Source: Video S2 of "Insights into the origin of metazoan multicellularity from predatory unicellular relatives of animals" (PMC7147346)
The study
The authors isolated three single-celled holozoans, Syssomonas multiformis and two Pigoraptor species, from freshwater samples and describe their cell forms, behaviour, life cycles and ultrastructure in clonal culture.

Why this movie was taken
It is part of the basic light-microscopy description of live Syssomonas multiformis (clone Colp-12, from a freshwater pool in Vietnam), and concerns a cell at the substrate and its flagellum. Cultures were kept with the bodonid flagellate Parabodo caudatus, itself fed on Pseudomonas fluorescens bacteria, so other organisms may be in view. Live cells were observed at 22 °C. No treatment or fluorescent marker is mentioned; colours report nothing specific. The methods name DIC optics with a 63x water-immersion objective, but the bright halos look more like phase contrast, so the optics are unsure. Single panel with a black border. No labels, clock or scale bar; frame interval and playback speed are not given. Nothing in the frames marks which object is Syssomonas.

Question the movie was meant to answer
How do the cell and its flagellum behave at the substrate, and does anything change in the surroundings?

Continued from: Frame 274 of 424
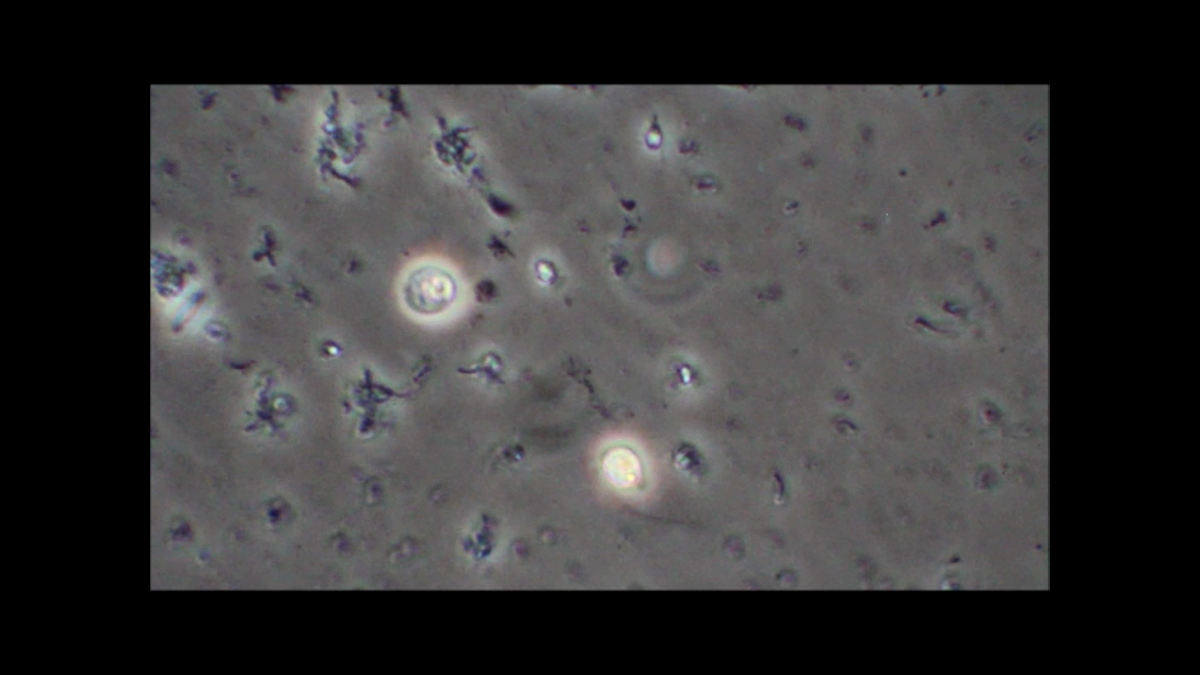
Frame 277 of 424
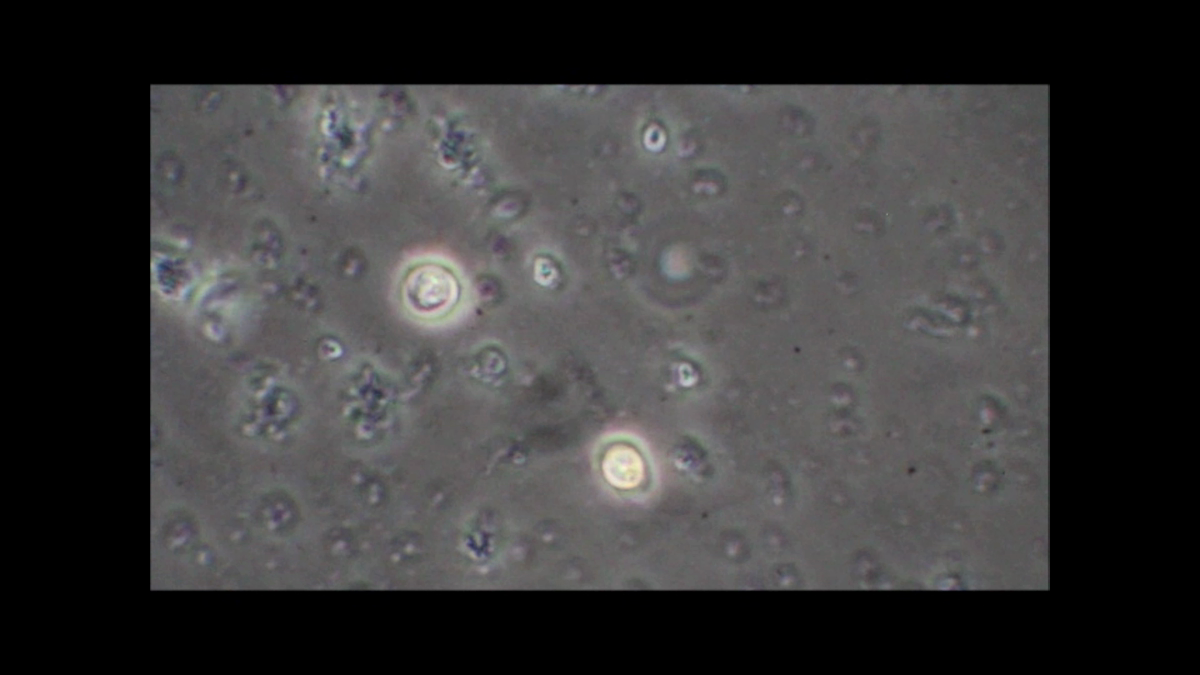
The smaller rounded cell holds its place while its long flagellum stays extended beside it and changes curvature slightly. The filament first slopes away below the body, then reaches about two cell diameters, and next its outer part lifts into a shallow, upturned arc before it is lost. This small, smooth change suits a slow or partial bend, or sparse glimpses of a faster beat. It remains visible as the bacterial film blurs, so at least part of it probably lies off the film.

The narrow cell beside the large clump is now recognisably a crescent, supporting the idea that the probable Parabodo has returned. It curves, swings slightly away from the clump, then broadens and blurs, probably by rolling or lifting, though the shifting focus contributes.

The floating body drifts about 2 µm past the settled cells instead of continuing toward the smaller one, and fine particles newly in focus stay still. Flagellar pumping therefore gains no support.

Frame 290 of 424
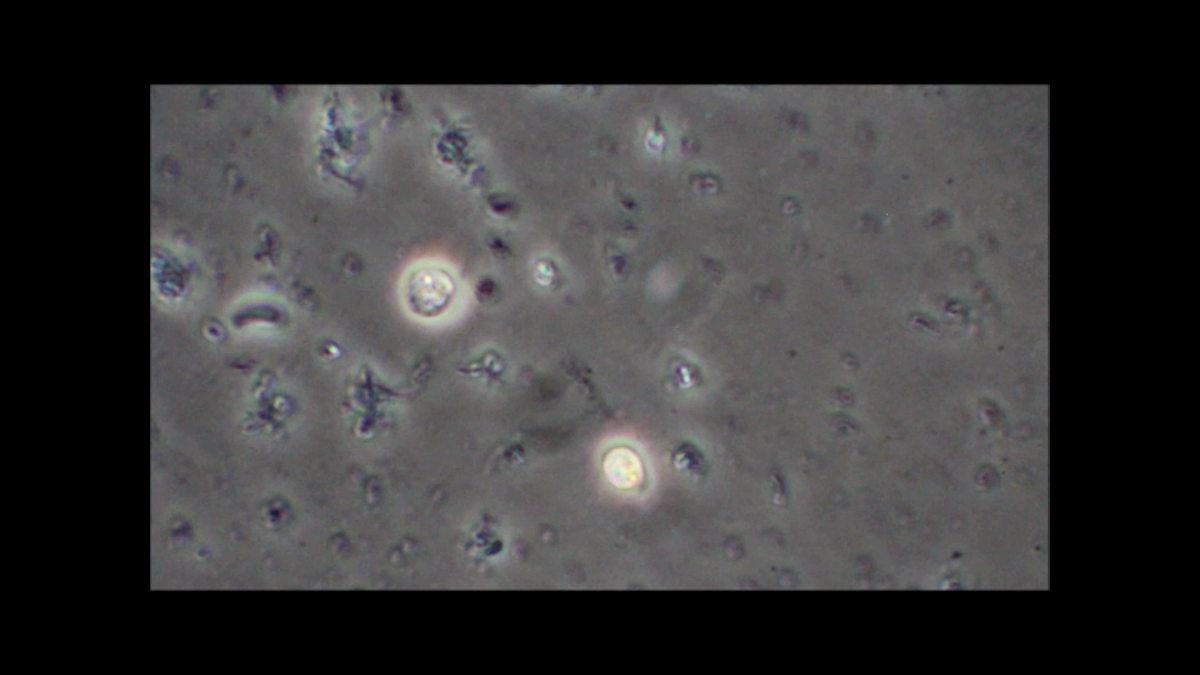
The crescent cell, probably Parabodo, turns and then settles close to the large bacterial clump. Its blurred, oblique body becomes a clear crescent in one quick step, then swings more slowly until it lies nearly parallel to the clump's lower side, a little apart from it. The film and the large rounded cell keep the same focus through most of this change, so the cell itself must have rolled or dropped toward the glass. This strengthens the case for genuine pivoting over an optical effect. Its flagella probably drive the turn, but none is resolved. The small pale body beside it stays in place, so it is separate from the crescent cell.

The larger rounded cell still shows its flagellum in brief, faint glimpses, now extended more toward the open space beside it than toward the tapered cell. The smaller one's flagellum is not resolved, and both cells hold their positions. The floating body wobbles, then slips about 4 µm, broadly toward the smaller cell, but the settled bacteria, sharp again once focus returns, are where they were. One wandering body is still too little to show that a flagellum is pumping water.

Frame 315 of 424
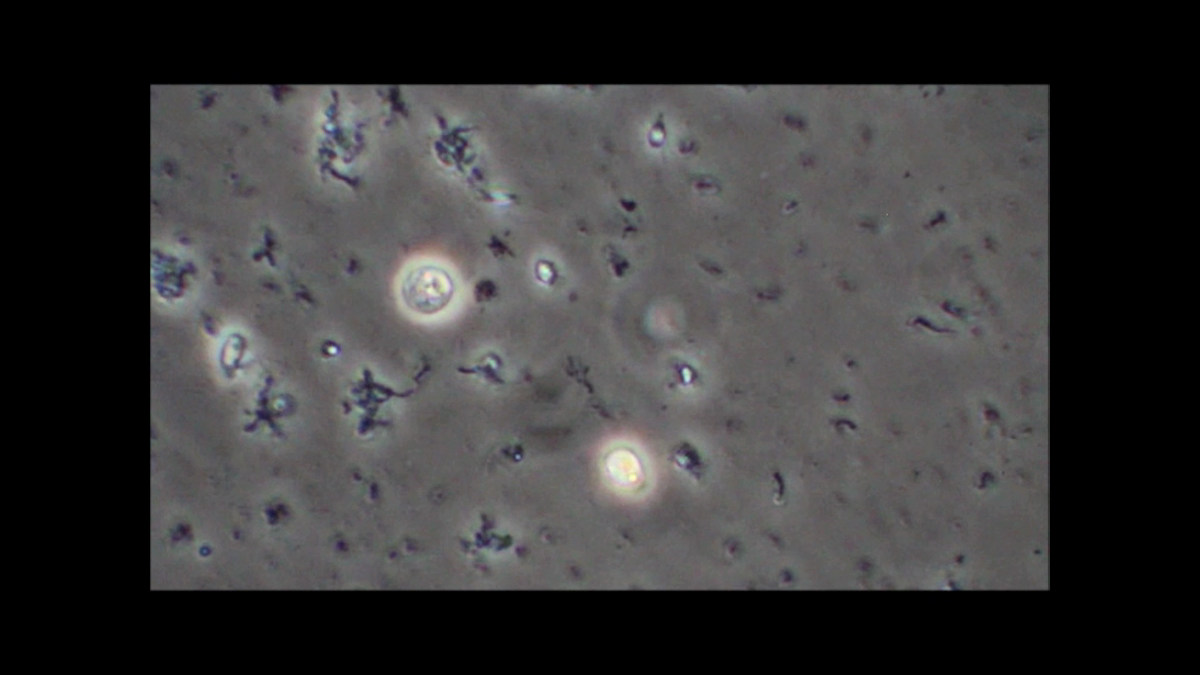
The crescent cell, probably Parabodo, is rolling over and over as it works its way from the large clump toward the next branched bacterial cluster, roughly 9 µm in all. It alternates between a dark, curved profile and a pale blur, tilts from nearly level to steep, then shows as a bright spindle and finally as an upright oval. Most of these switches happen while the film stays equally blurred, so they reflect rolling, tipping or quick movement of the cell; only the last view coincides with refocusing. Flagellar beating probably drives this, though no flagellum is resolved on it.

The larger rounded cell goes on rocking at its earlier rhythm, and short pieces of its flagellum flash up beside it at changing angles. The smaller cell's flagellum reappears as a nearly straight line sloping away below it for about two cell diameters. Only a short, slightly curved stretch near the body can then be followed for several frames before that too is lost, so its outer part has probably bent out of focus.

The floating body wobbles about 7 µm, broadly toward the smaller cell's side, but nearby settled bacteria stay put, so pumping remains unproven.

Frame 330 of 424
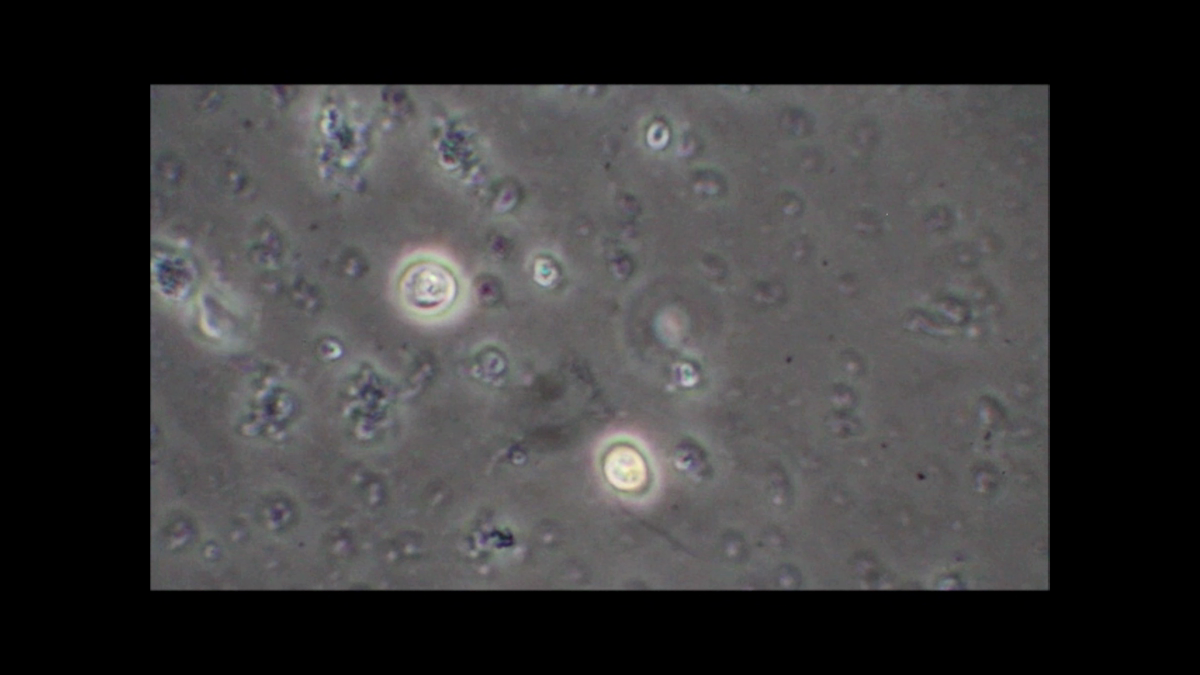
The crescent cell, probably Parabodo, turns back from the branched cluster and ends beside the large bacterial clump, about 7 µm away. At first it rolls almost on the spot, changing from a pale oval to a broad dark body and back to a pale one while the bacterial film stays sharp, so these are real changes of posture. It then lies obliquely as a narrow spindle and slips to the clump late and quickly. Its flagella probably drive this, though none is resolved, and the reversal suits a flagellate searching among patches of food.

The smaller rounded cell stays put as its flagellum returns below it, sloping away for more than a cell diameter. It shows best as the film blurs, supporting a position at least partly off the film. Its similar angle in two separate views reveals no clear stroke.

The floating body wobbles by only about 2 µm, and fine particles that have come into focus stay still, so there is again no sign of pumping.

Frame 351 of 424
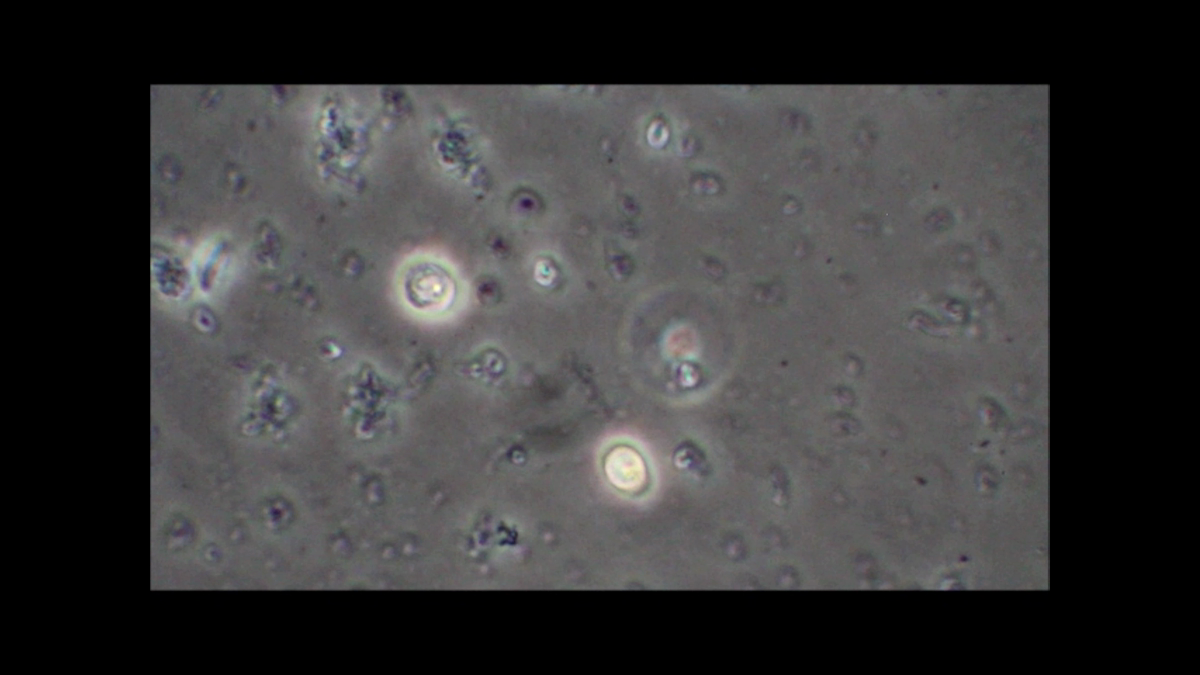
The two rounded cells continue to work their flagella without leaving their places. The larger cell's filament comes back into view late on, in a new position at nearly every frame, and it now points into the open space toward the floating body's side, well round from its earlier direction toward the tapered cell. The smaller cell's long process gives way to a short hook close to the body, then a steeper, bent stretch of less than a cell diameter that fades. The change of angle and curvature supports slow active bending, probably with the outer part out of focus.

The tapered cell lets go of its clump: its dark body becomes a pale ring, then a small round body, and slides about 6 µm back toward where it began. A roll or lift from the glass followed by swimming would explain this, but so would being carried by moving water.

The crescent cell, probably Parabodo, stays close to the large clump. It first straightens up along the clump's side, then shifts along it and slowly swings past upright to tilt the opposite way. The floating body drifts about 4 to 5 µm, broadly toward the smaller cell. Fine particles mostly jitter, so no clear pumped current appears.

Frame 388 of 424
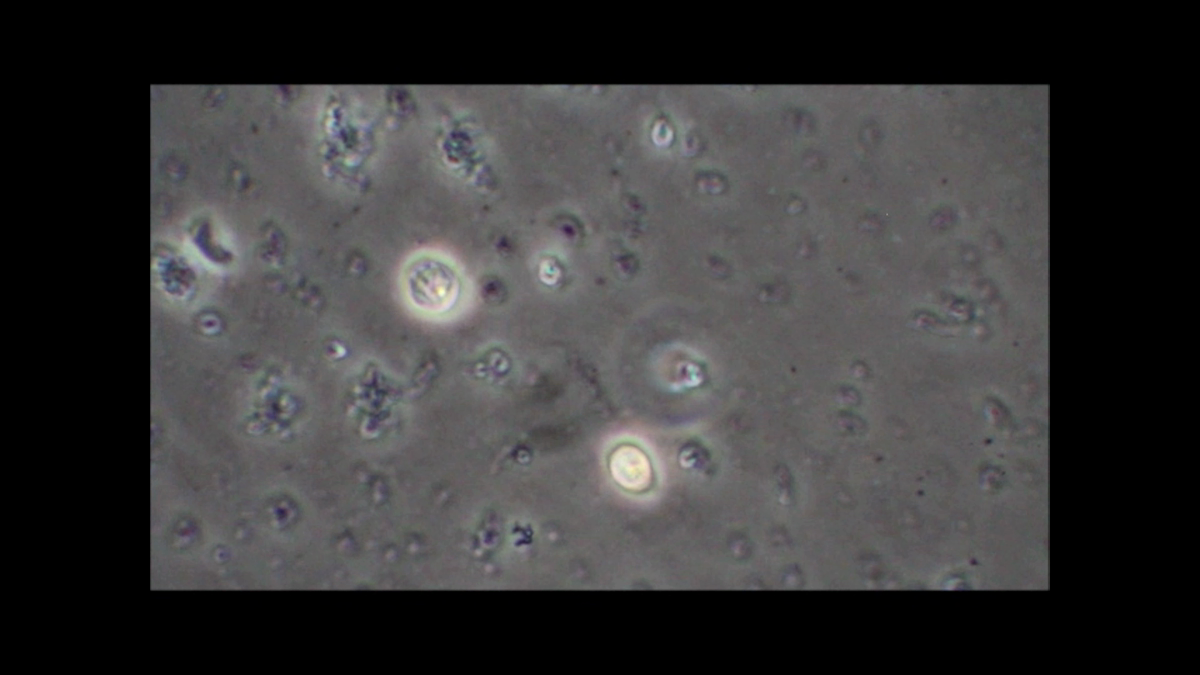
The larger rounded cell's beat is clearest here. Its flagellum, at least 25 to 30 µm long or nearly three cell diameters, carries rounded bends whose places change from frame to frame and recur about every three to four frames. It points into the open space between the settled cells and the floating body, roughly a quarter turn from its direction early in the movie. One bright granule also moves off centre, which fits slow turning of the whole lightly held cell. A beat like this in a cell that does not travel should drive water along the flagellum.

The smaller cell's flagellum slopes away below it, seen at first for over a cell diameter, then as a short stretch near the body, then not at all. Its body is now plainly oval, longest toward the side where the flagellum lies.

The water gives no clear answer. The tapered cell goes on about 9 µm from its clump and ends near its starting place, and the floating body shifts about 4 µm toward the smaller cell, but other particles mostly jitter.

The crescent cell, probably Parabodo, keeps turning beside the large clump: it stays nearly upright, then swings abruptly to lie level and broad, and finally tips to the opposite slant.

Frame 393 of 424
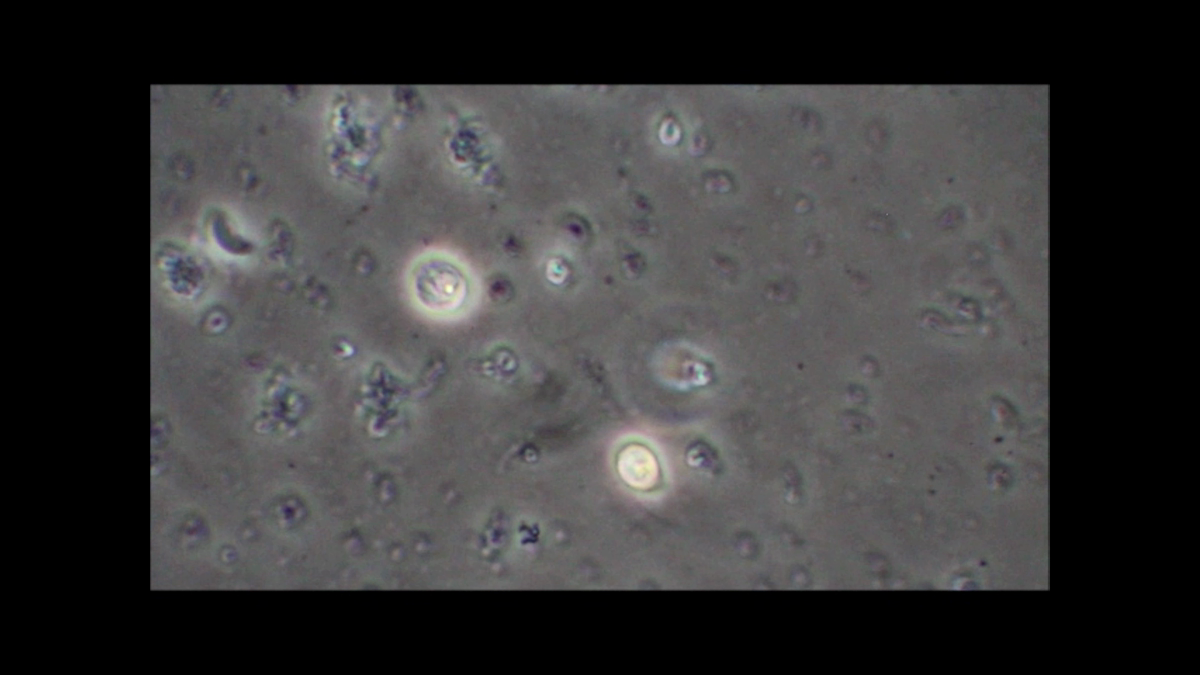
The crescent cell, probably Parabodo, swings steeper, then tips back to a slant while edging about 2 µm away from the large bacterial clump. The bacterial film stays in similar focus, so this is a real pivot. Its flagella probably drive it, though none is resolved.

The larger rounded cell is active too: its flagellum shows briefly as a thin line pointing into the open space beside it, as before. The smaller cell's flagellum begins to reappear below it only at the end, too faintly to read a stroke.

Both rounded cells, the bacterial clumps and most small bodies slide together by about 1 µm. Such a uniform shift points to the slide or stage moving; a pumped current should carry suspended particles past bacteria stuck to the glass. Allowing for that shift, both rounded cells hold their places and the large cell's bright granule stays on the same side. The floating body barely travels but looks more elongated, probably by turning or changing height.

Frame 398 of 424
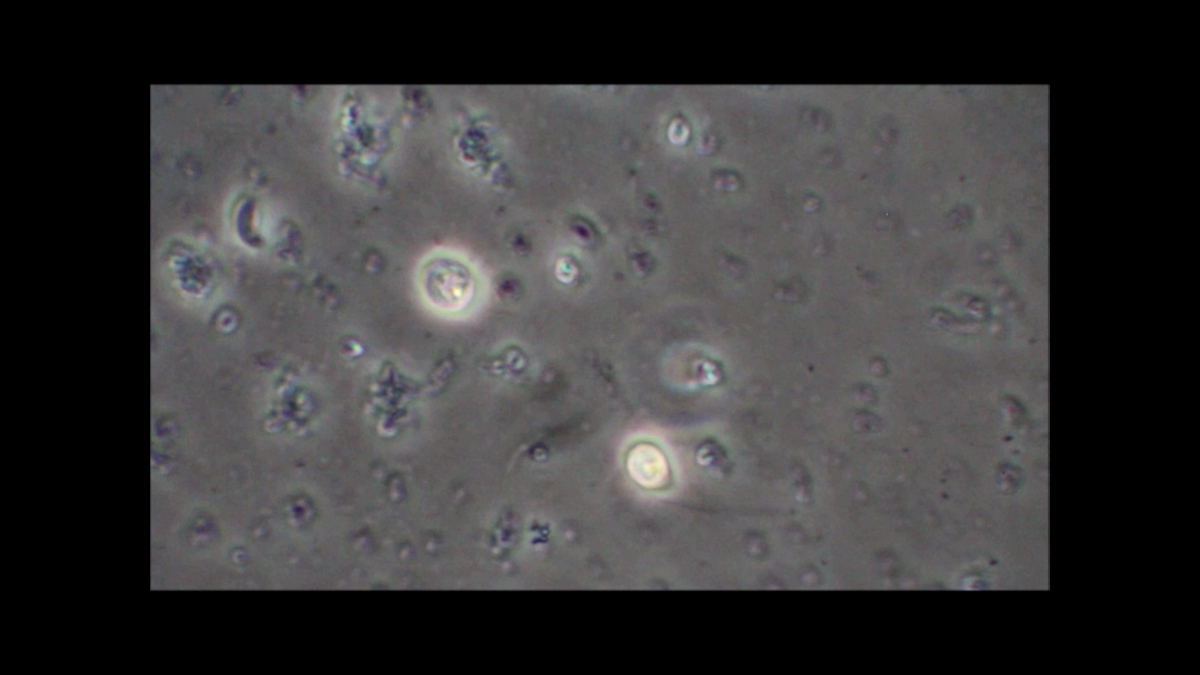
The smaller rounded cell keeps its body in place while its long flagellum bends beside it. The filament is seen repeatedly, first sloping away below the cell, then ending as a nearly level line more than two cell diameters long. Dynein-driven bending is the likely cause, but the change is gradual and too sparsely seen to tell a slow sweep from glimpses of a faster beat. The bacterial film stays in focus while the filament shows, so much of the flagellum lies close to the film's level here, although earlier views placed part of it off the film.

The crescent cell, probably Parabodo, quickly swings from a slant to upright, then mostly holds that posture while edging about 2 µm farther from the large clump. It pales briefly and darkens again, probably by rolling or rocking.

The whole field slides about 1–2 µm further, the floating body included, so this is again slide or stage movement and gives no evidence of pumping.

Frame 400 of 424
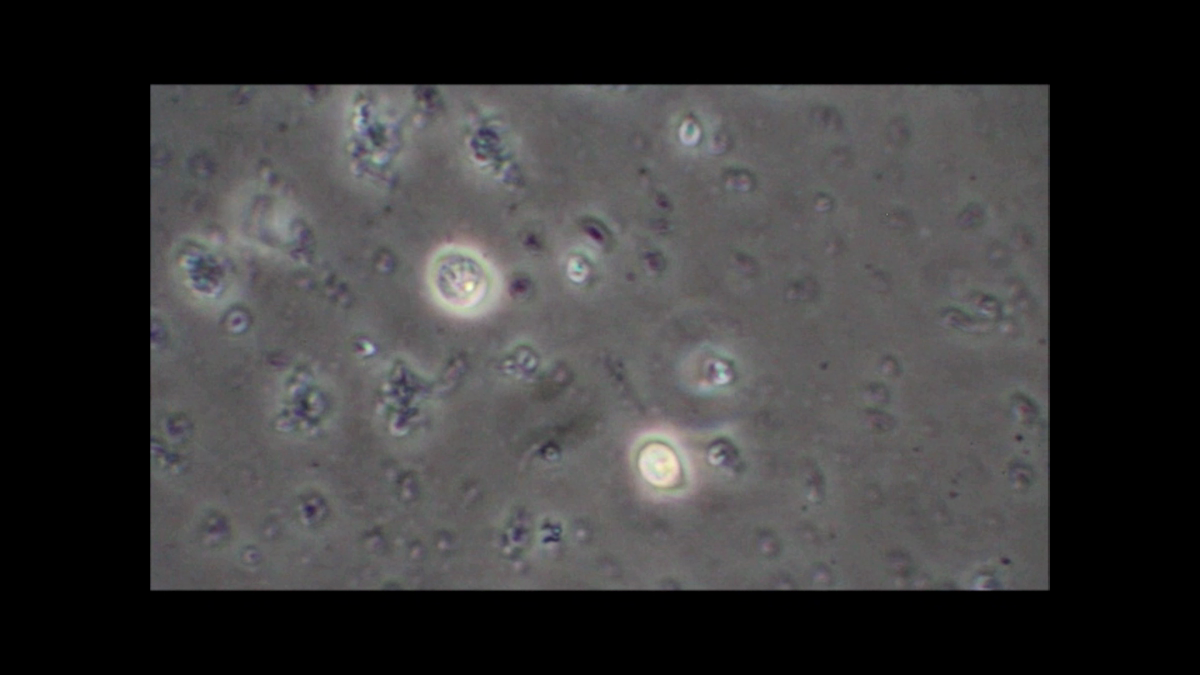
The crescent cell, probably Parabodo, abruptly rolls or lifts off the glass beside its bacterial clump. It holds its dark, curved, nearly upright posture at first, then becomes a broad, pale blur in a single step, still in about the same place. The neighbouring bacteria stay well resolved, so a focus change cannot explain most of it. A flagellar stroke probably tipped the cell, though no flagellum is resolved on it and swift movement during the exposure could add blur.

The smaller rounded cell keeps its place as its flagellum fades from view. The nearly level line below it weakens and is gone by the end, while the bacterial film remains sharp. The flagellum has probably bent to another level or begun moving too fast to resolve, but disappearance alone shows no stroke.

The whole field slides about 2 µm further in the same direction, settled bacteria included, so stage or slide movement continues and gives no evidence of pumping.

